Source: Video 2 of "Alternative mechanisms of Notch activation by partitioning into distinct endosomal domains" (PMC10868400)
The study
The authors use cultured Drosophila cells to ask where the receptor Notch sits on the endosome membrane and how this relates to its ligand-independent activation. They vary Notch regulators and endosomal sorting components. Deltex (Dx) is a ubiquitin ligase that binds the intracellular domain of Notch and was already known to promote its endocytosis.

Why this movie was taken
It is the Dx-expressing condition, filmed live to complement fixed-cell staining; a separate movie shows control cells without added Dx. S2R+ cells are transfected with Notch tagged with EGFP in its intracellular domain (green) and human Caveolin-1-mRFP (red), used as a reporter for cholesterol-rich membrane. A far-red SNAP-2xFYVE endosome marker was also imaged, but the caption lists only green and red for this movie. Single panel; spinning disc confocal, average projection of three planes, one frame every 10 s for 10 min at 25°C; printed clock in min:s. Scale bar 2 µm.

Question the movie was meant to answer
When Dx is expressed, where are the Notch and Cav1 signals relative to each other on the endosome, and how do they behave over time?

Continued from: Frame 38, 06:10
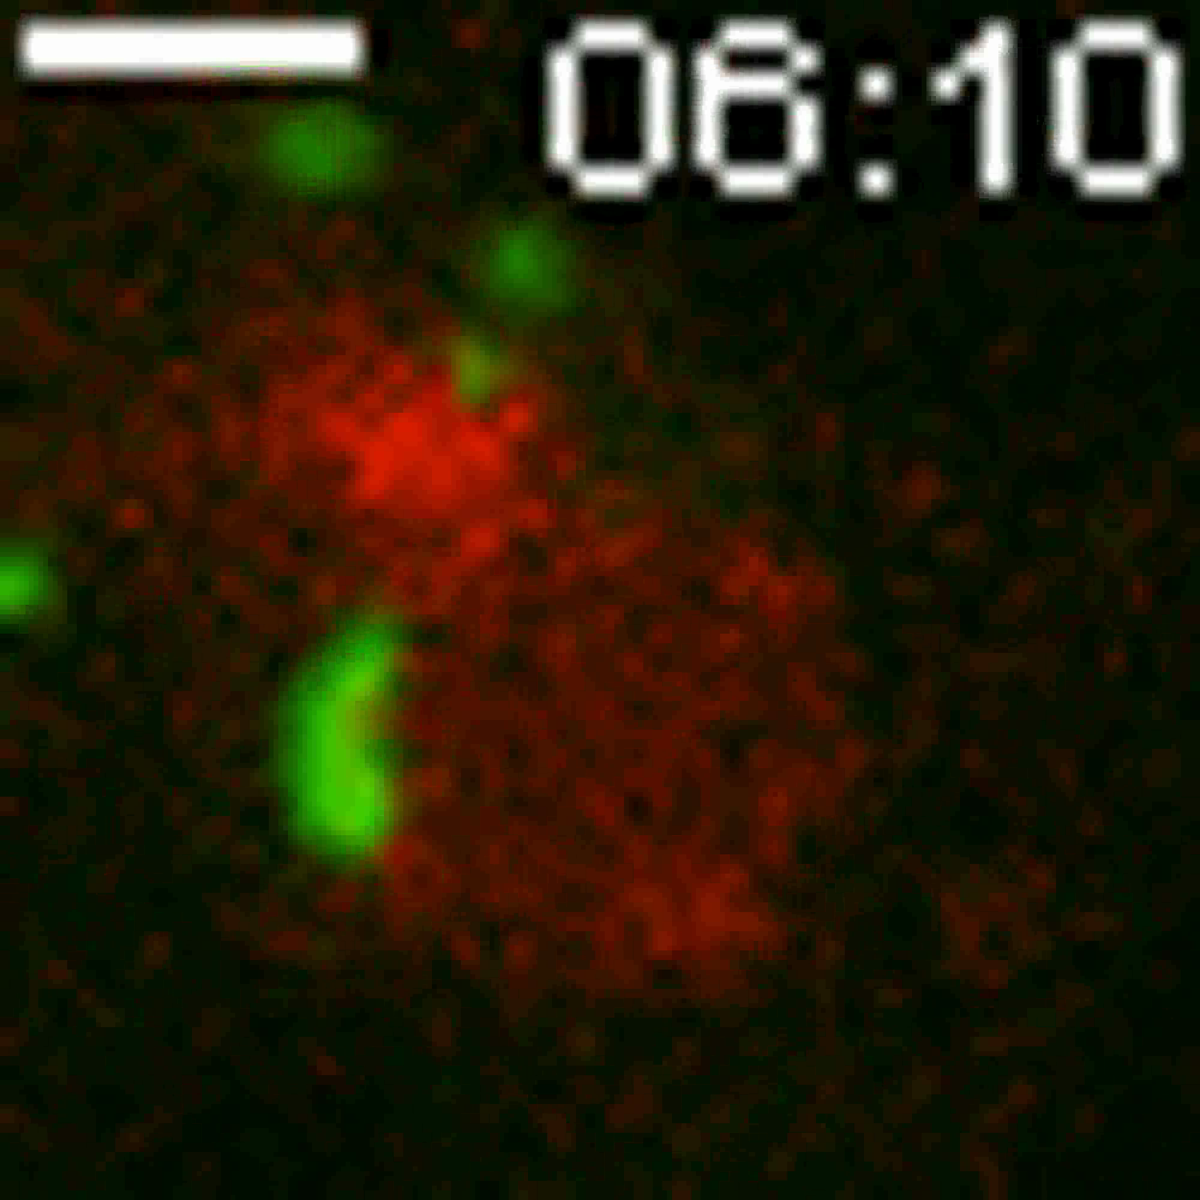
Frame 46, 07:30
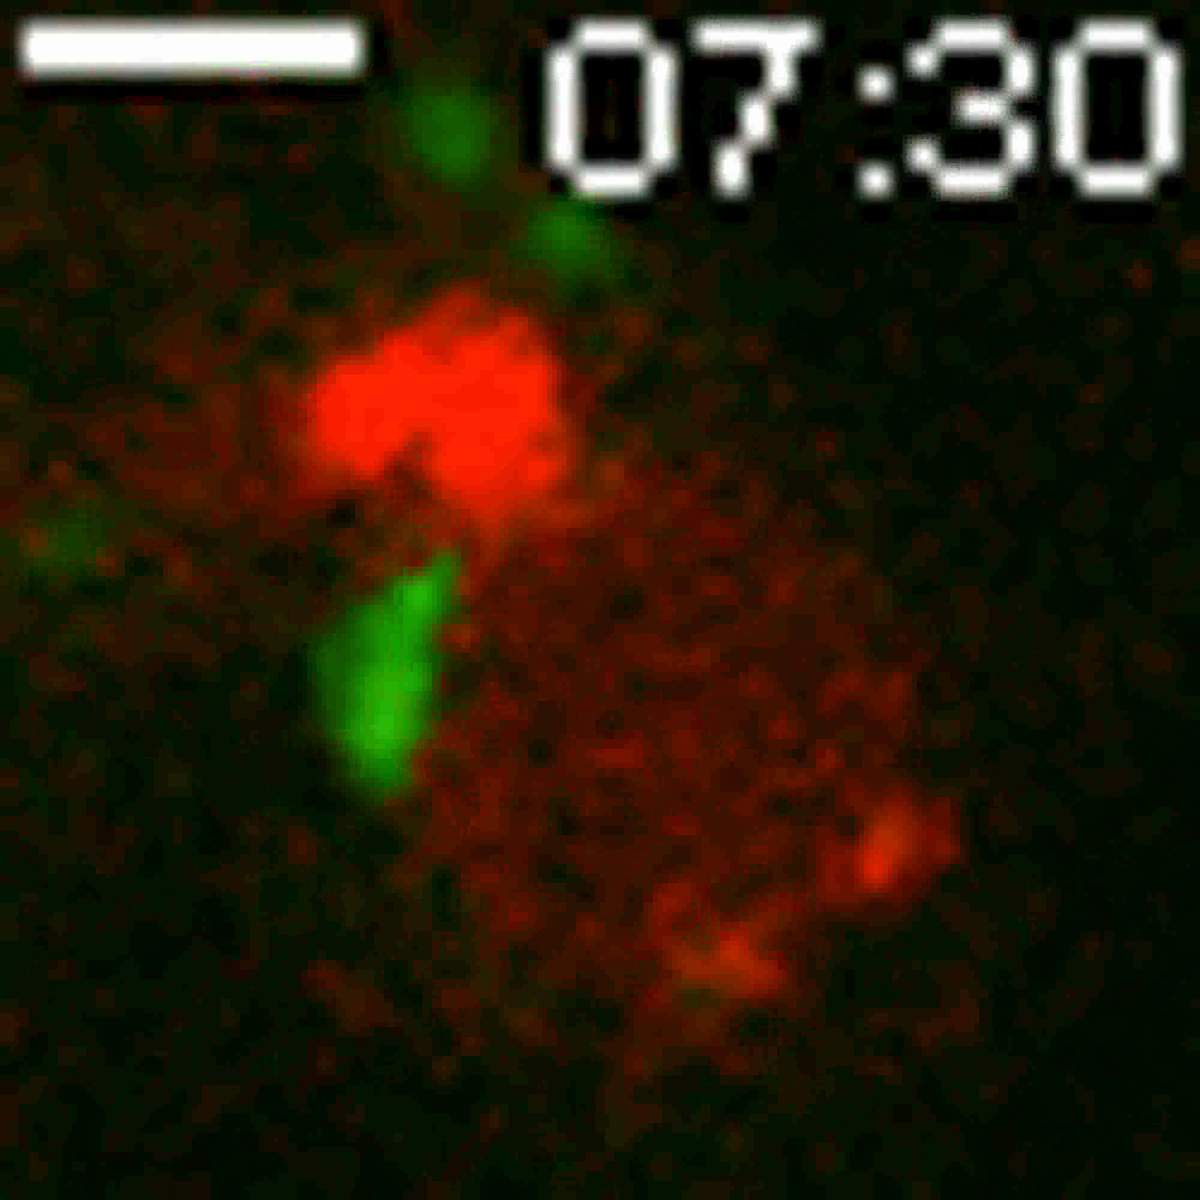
The Notch domain keeps its size but edges about half a micrometre along the rim toward the Cav1 mass, which brightens without mixing with it. The crescent pinches into two lobes at 06:20, refills by 06:50, and becomes a half-moon with its flat side toward the endosome. By 07:30 it tapers to a tip pointing at the Cav1 mass, about 1.4 µm long. This repeated resealing further supports one fluid domain.

The Cav1 mass dims until 06:40, then brightens strongly by 07:30 into a body about 1.5 µm wide, with an indented side and a short taper toward the endosome. It stays at the same site on the endosome throughout, so Notch is the one approaching. Cav1 carriers may be clustering there, but Notch dims modestly meanwhile, so a focus shift could contribute. Even beside this bright mass, Notch stops at a narrow gap.

On the opposite rim, two Cav1 spots are present by 07:30. One appears where a faint Notch punctum lay from 06:50, with possible weak overlap, so segregation may be less strict for small Notch structures than for the main domain.

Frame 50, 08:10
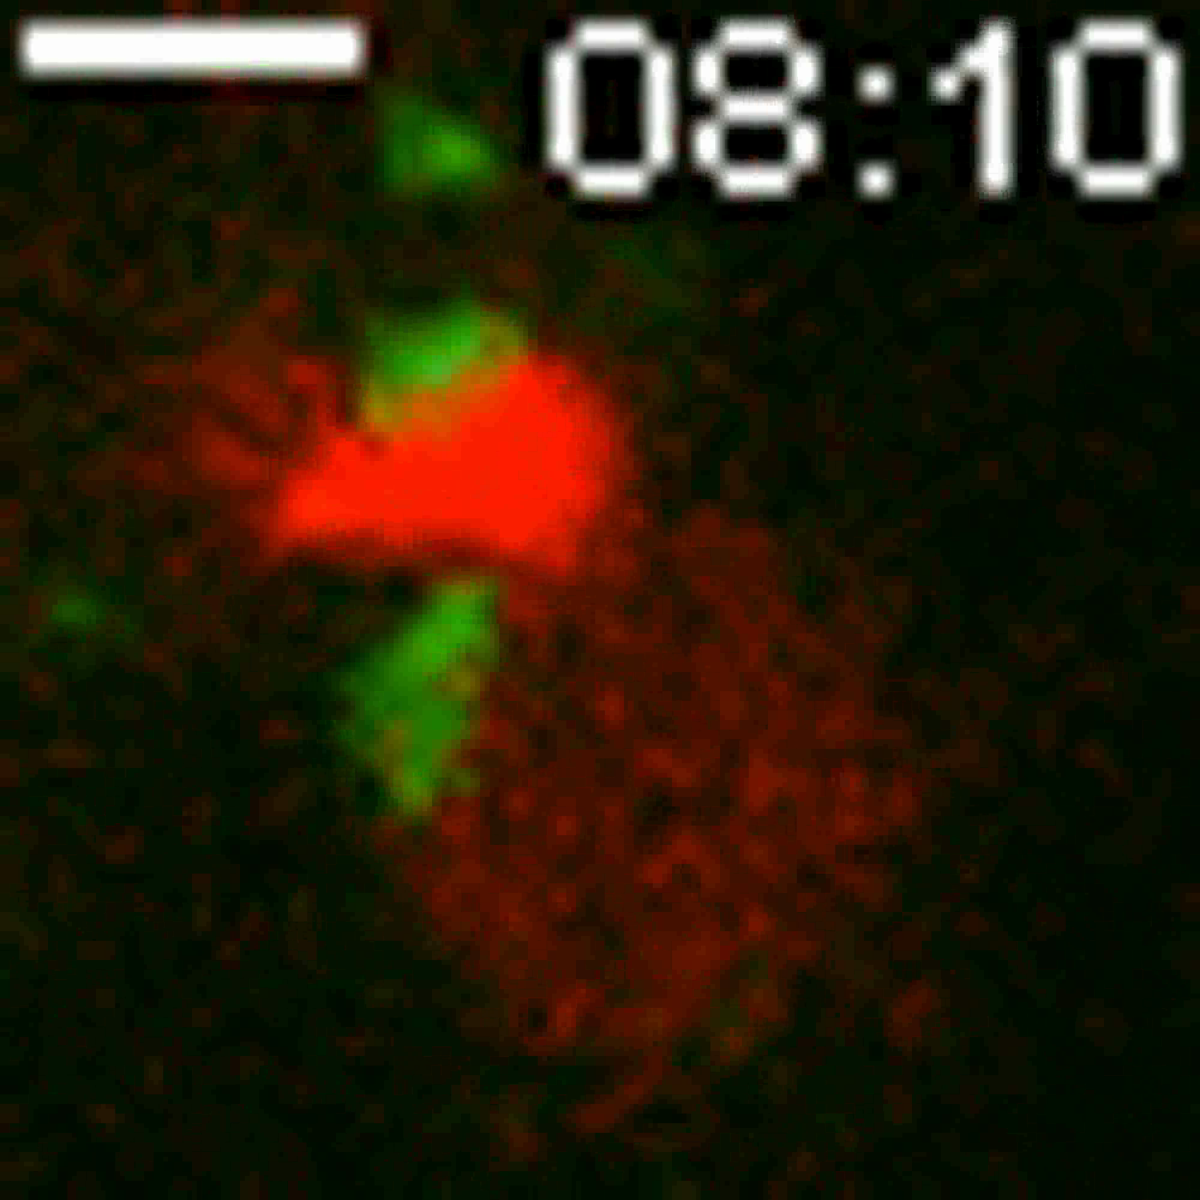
A second, separate Notch domain now sits on the outer face of the Cav1 mass, away from the endosome, so this Cav1-rich body is no longer bordered by Notch on one side only. It appears between 07:40 and 07:50 as an arc about 1 µm long and moves with the mass through 08:10. The Notch puncta beyond the mass are still visible when it appears, so neither simply became the patch; a Notch vesicle probably docked, or a pre-existing domain turned into focus. A weak Notch patch also overlapped the outer part of the mass around 02:00, which makes a recurring domain plausible. Its border with Cav1 is fairly sharp at first, then overlaps partly, which could be local mixing or projection.

The mass spreads sideways and drifts with the endosome, keeping the same distance from it, without visibly fusing. The original Notch band stays about 1.4 µm long behind the same narrow gap, but dims and shows weak Cav1 speckles, so separation is incomplete.

On the opposite rim, one Cav1 spot condenses at 07:50 before both spots fade, again suggesting transient clusters or carriers rather than stable domains.

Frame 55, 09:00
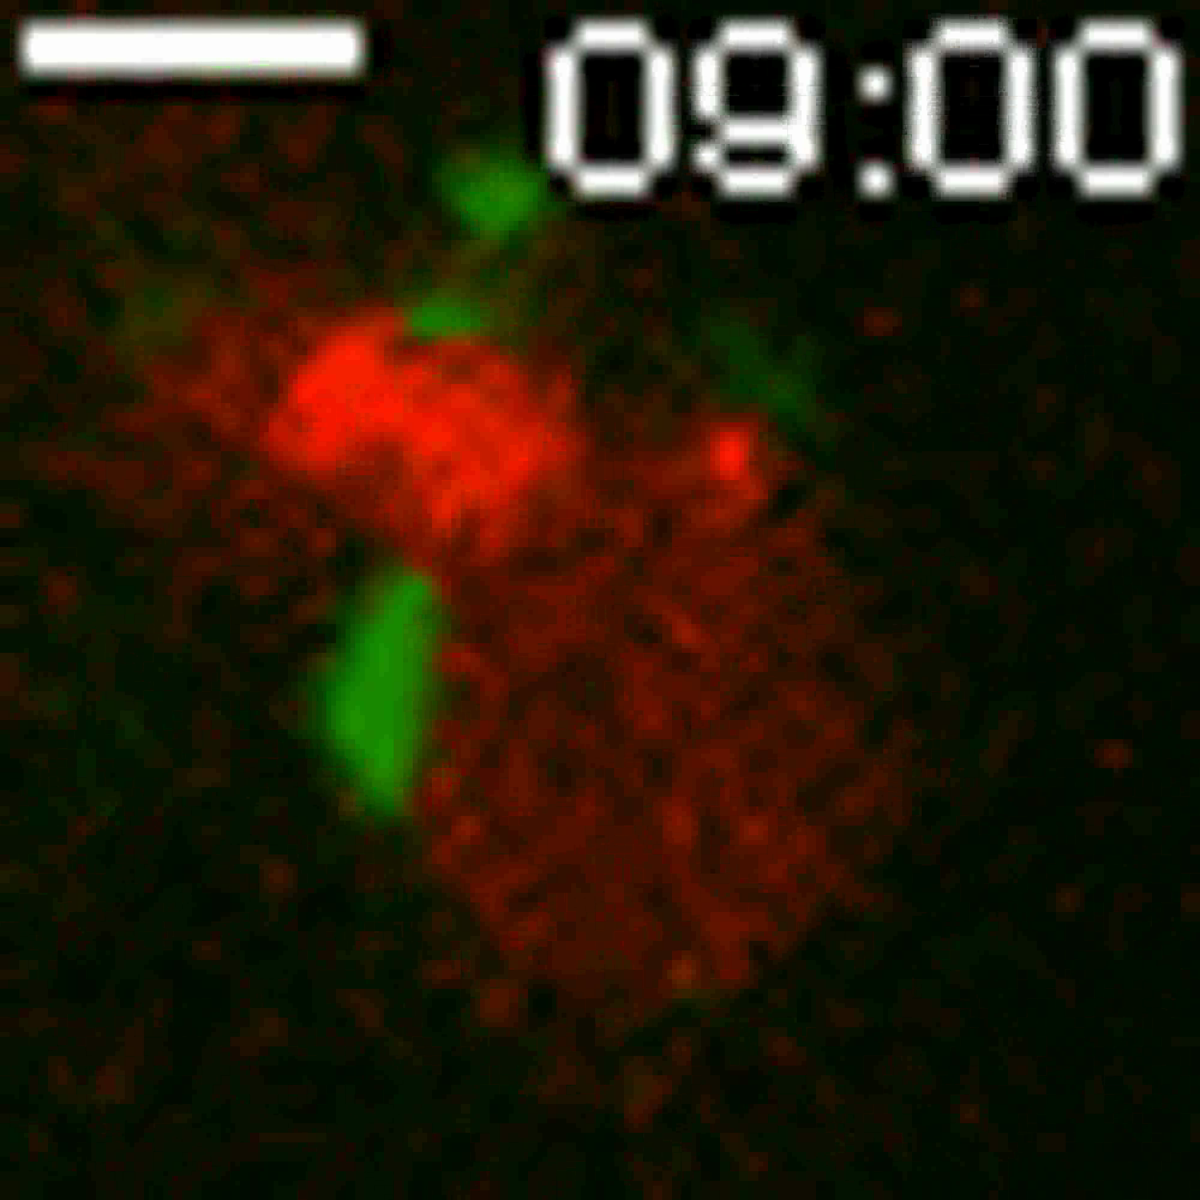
The original Notch domain evens out and stays segregated, while the second Notch domain on the Cav1 mass shrinks. The original becomes a half-moon by 08:20, then a smooth, brighter band about 1.5 µm long at 09:00, largely clear of the Cav1 speckles seen at 08:10; that overlap was therefore transient or projected. It shifts roughly with the endosome.

The second domain fades from its nearly 1 µm arc, overlaps Cav1 strongly at 08:40, and by 08:50 is a compact spot under 0.5 µm with little overlap. Notch may have briefly mixed with Cav1 membrane and re-sorted, or the mass may have turned. Either way, this domain is less stable than the original.

The Cav1 mass becomes dimmer and mottled, with diffuse signal reaching the endosome's pole. Its membrane may be dispersing or leaving focus, but fusion is not shown. Farther along the rim, a small Cav1 spot is compact at 08:40 and again at 09:00, beside a faint Notch streak lying outside it, another side-by-side arrangement.

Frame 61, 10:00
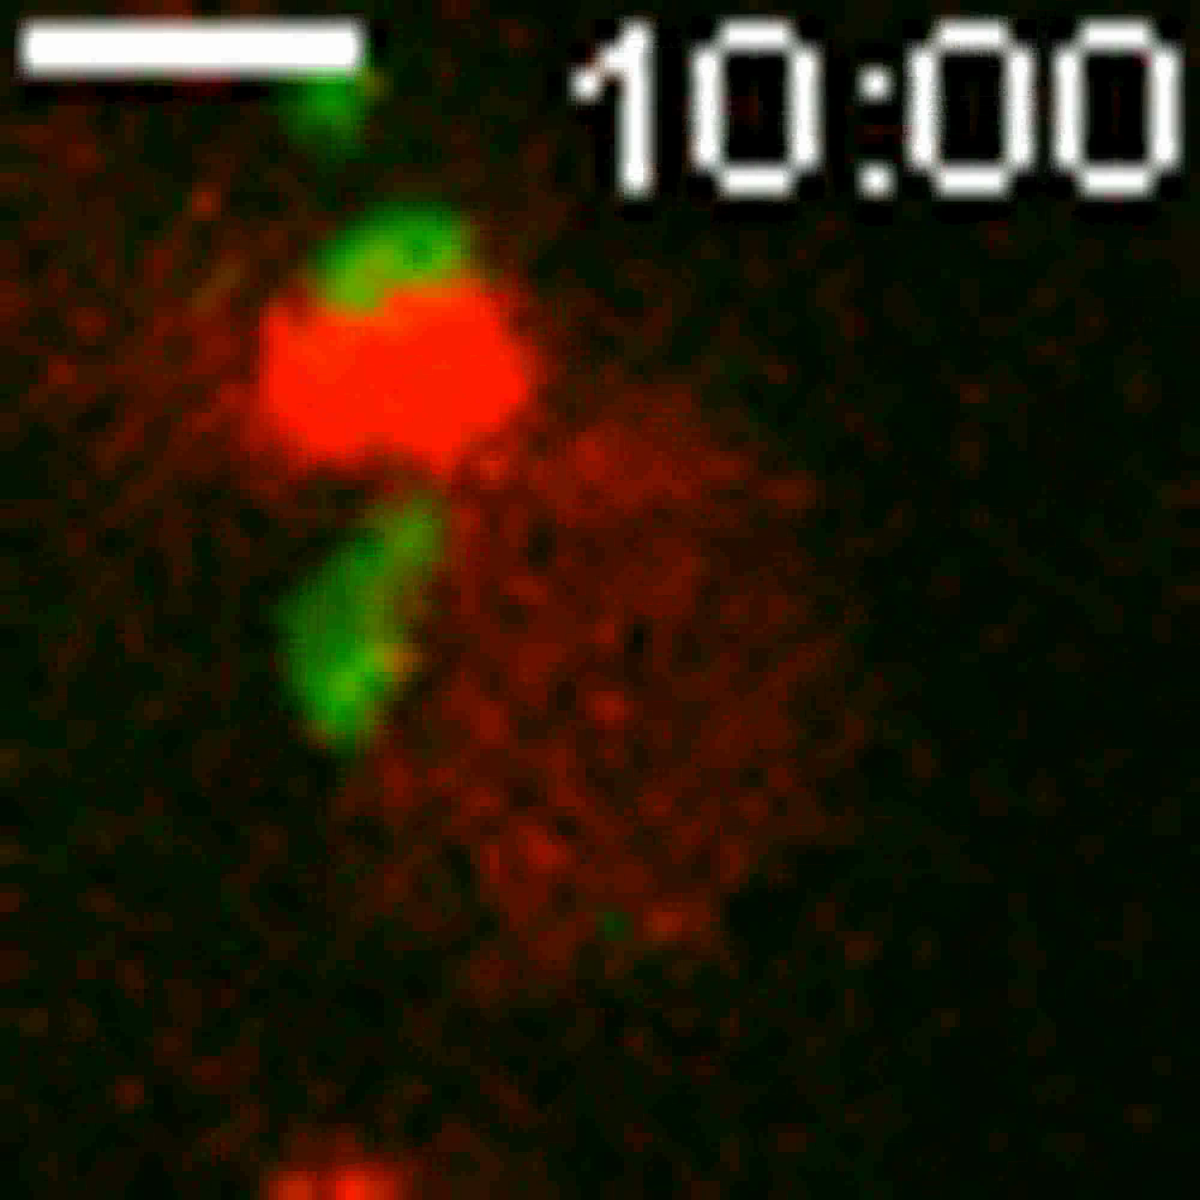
The second Notch domain recovers and caps the Cav1 mass again, while the original domain keeps its place on the endosome. The spot regrows to about 0.8 µm by 09:10, brightens most at 09:30 to 09:40, and remains a cap about 1 µm wide at 10:00. The Notch punctum beyond it stays separate, so its fusion did not supply this receptor. Cav1 compacts and brightens beneath the cap. The shrinkage and dispersal suggested at 09:00 were therefore probably largely turning or defocus. Overlap stays mostly at the interface, widening at 09:20 and 09:40, so Notch and Cav1 touch and perhaps mix locally without merging.

The original Notch domain narrows toward the mass and becomes uneven but stays about 1.5 µm long, moving roughly with the endosome. Weak Cav1 overlap comes and goes along it. The smaller Cav1–Notch pair on the rim disappears together by 09:30, probably leaving focus. Over ten minutes, the main Notch domain deforms repeatedly and migrates nearly 3 µm round the endosome to lie beside the Cav1 mass, yet stays confined and largely segregated from bright Cav1; this movie alone cannot show that Dx causes this.

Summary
On endosomes, Notch either enters internal vesicles and is degraded or stays on the limiting membrane, where cleavage can release its signalling domain. Deltex promotes Notch uptake. Here, one large Notch patch stays at the edge of a Cav1-positive compartment about 3.5 µm across, probably an enlarged endosome, for all ten minutes. It starts just under 1 µm long (00:00), grows to a smooth band about 2 µm long with roughly twice the signal (01:40), and then repeatedly contracts, stretches and pinches. Paired lobes at 01:10, 03:40 and 06:20 refill within 10 to 30 s, as expected of receptor moving within a confined, fluid domain, although some contractions (04:00) lose signal and so include tilt or defocus. The domain also travels: it shifts about 1 µm round the rim by 02:50, then reverses and migrates nearly 3 µm, over about a hundred degrees, between 03:20 and 07:30. A large Cav1 mass, seen from 01:10, fading around 05:00 and bright again by 07:30, keeps its bearing on the endosome whenever visible, so Notch moves up to it. Other Cav1 is transient: a bright cap at one end of Notch (01:30) is gone by 03:10, and a rim spot condenses by 05:10 and then fades. A second Notch domain appears on the mass's outer face by 07:50, shrinks by 08:50 and caps it again by 10:00. Fusion with the endosome is not shown.

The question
Largely answered for this endosome. With Dx expressed, most Notch lies beside bright Cav1 membrane rather than within it. This is clearest at 01:30, where Cav1 caps one end of the Notch band, and at 10:00, where Notch caps the Cav1 body. The two also move independently: Notch migrates along the rim while the Cav1 mass holds its site and smaller Cav1 patches come and go. Along the rim, Cav1 is about 15% lower where Notch is densest than elsewhere; in the control movie, without added Dx, it is about 25% higher there and the patches often coincide. Separation is incomplete: weak overlap appears at 00:10, 04:50, 08:10 and 10:00, though projection could produce some of it. This fits earlier work in which Dx drove Notch into compartments lacking a marker of cholesterol-rich membrane and held it at the late endosome's edge [PMC4032575]. Averaged planes cannot prove that Notch is on the limiting membrane, FYVE is not displayed, and one endosome per condition cannot establish that Dx causes the difference.

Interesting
1. The Notch domain migrates round the rim while the Cav1 mass, which drifts with the endosome at a steady distance, stays put. Notch probably moves laterally in the membrane; the endosome could instead turn while the mass is held from outside. Sure of the relative movement, moderately sure of the cause. Tracking a fixed mark on the membrane in fast volumes would separate these.

2. Notch lobes rejoin repeatedly, and the domain stays compact after its bright Cav1 cap disappears (03:10 to 03:30). It may be a fluid phase confined by something other than bright Cav1 membrane, such as a protein scaffold or Dx-linked clustering; Dx-driven Notch uptake did not need cholesterol in earlier work [PMC4032575]. Fairly sure of the observation, unsure of the cause. Bleaching half the patch should give rapid recovery from the other half with little from outside, and cholesterol depletion or loss of candidate scaffolds would test confinement.

3. A second Notch domain caps the Cav1 body, which stays near the endosome without visible fusion. This body may be another endosome with the same sorted arrangement, or a carrier in contact with the first. Fairly sure of the side-by-side arrangement, unsure of the body's identity. FYVE, Rab markers and correlative electron microscopy would identify it; photoactivating Notch would test exchange.

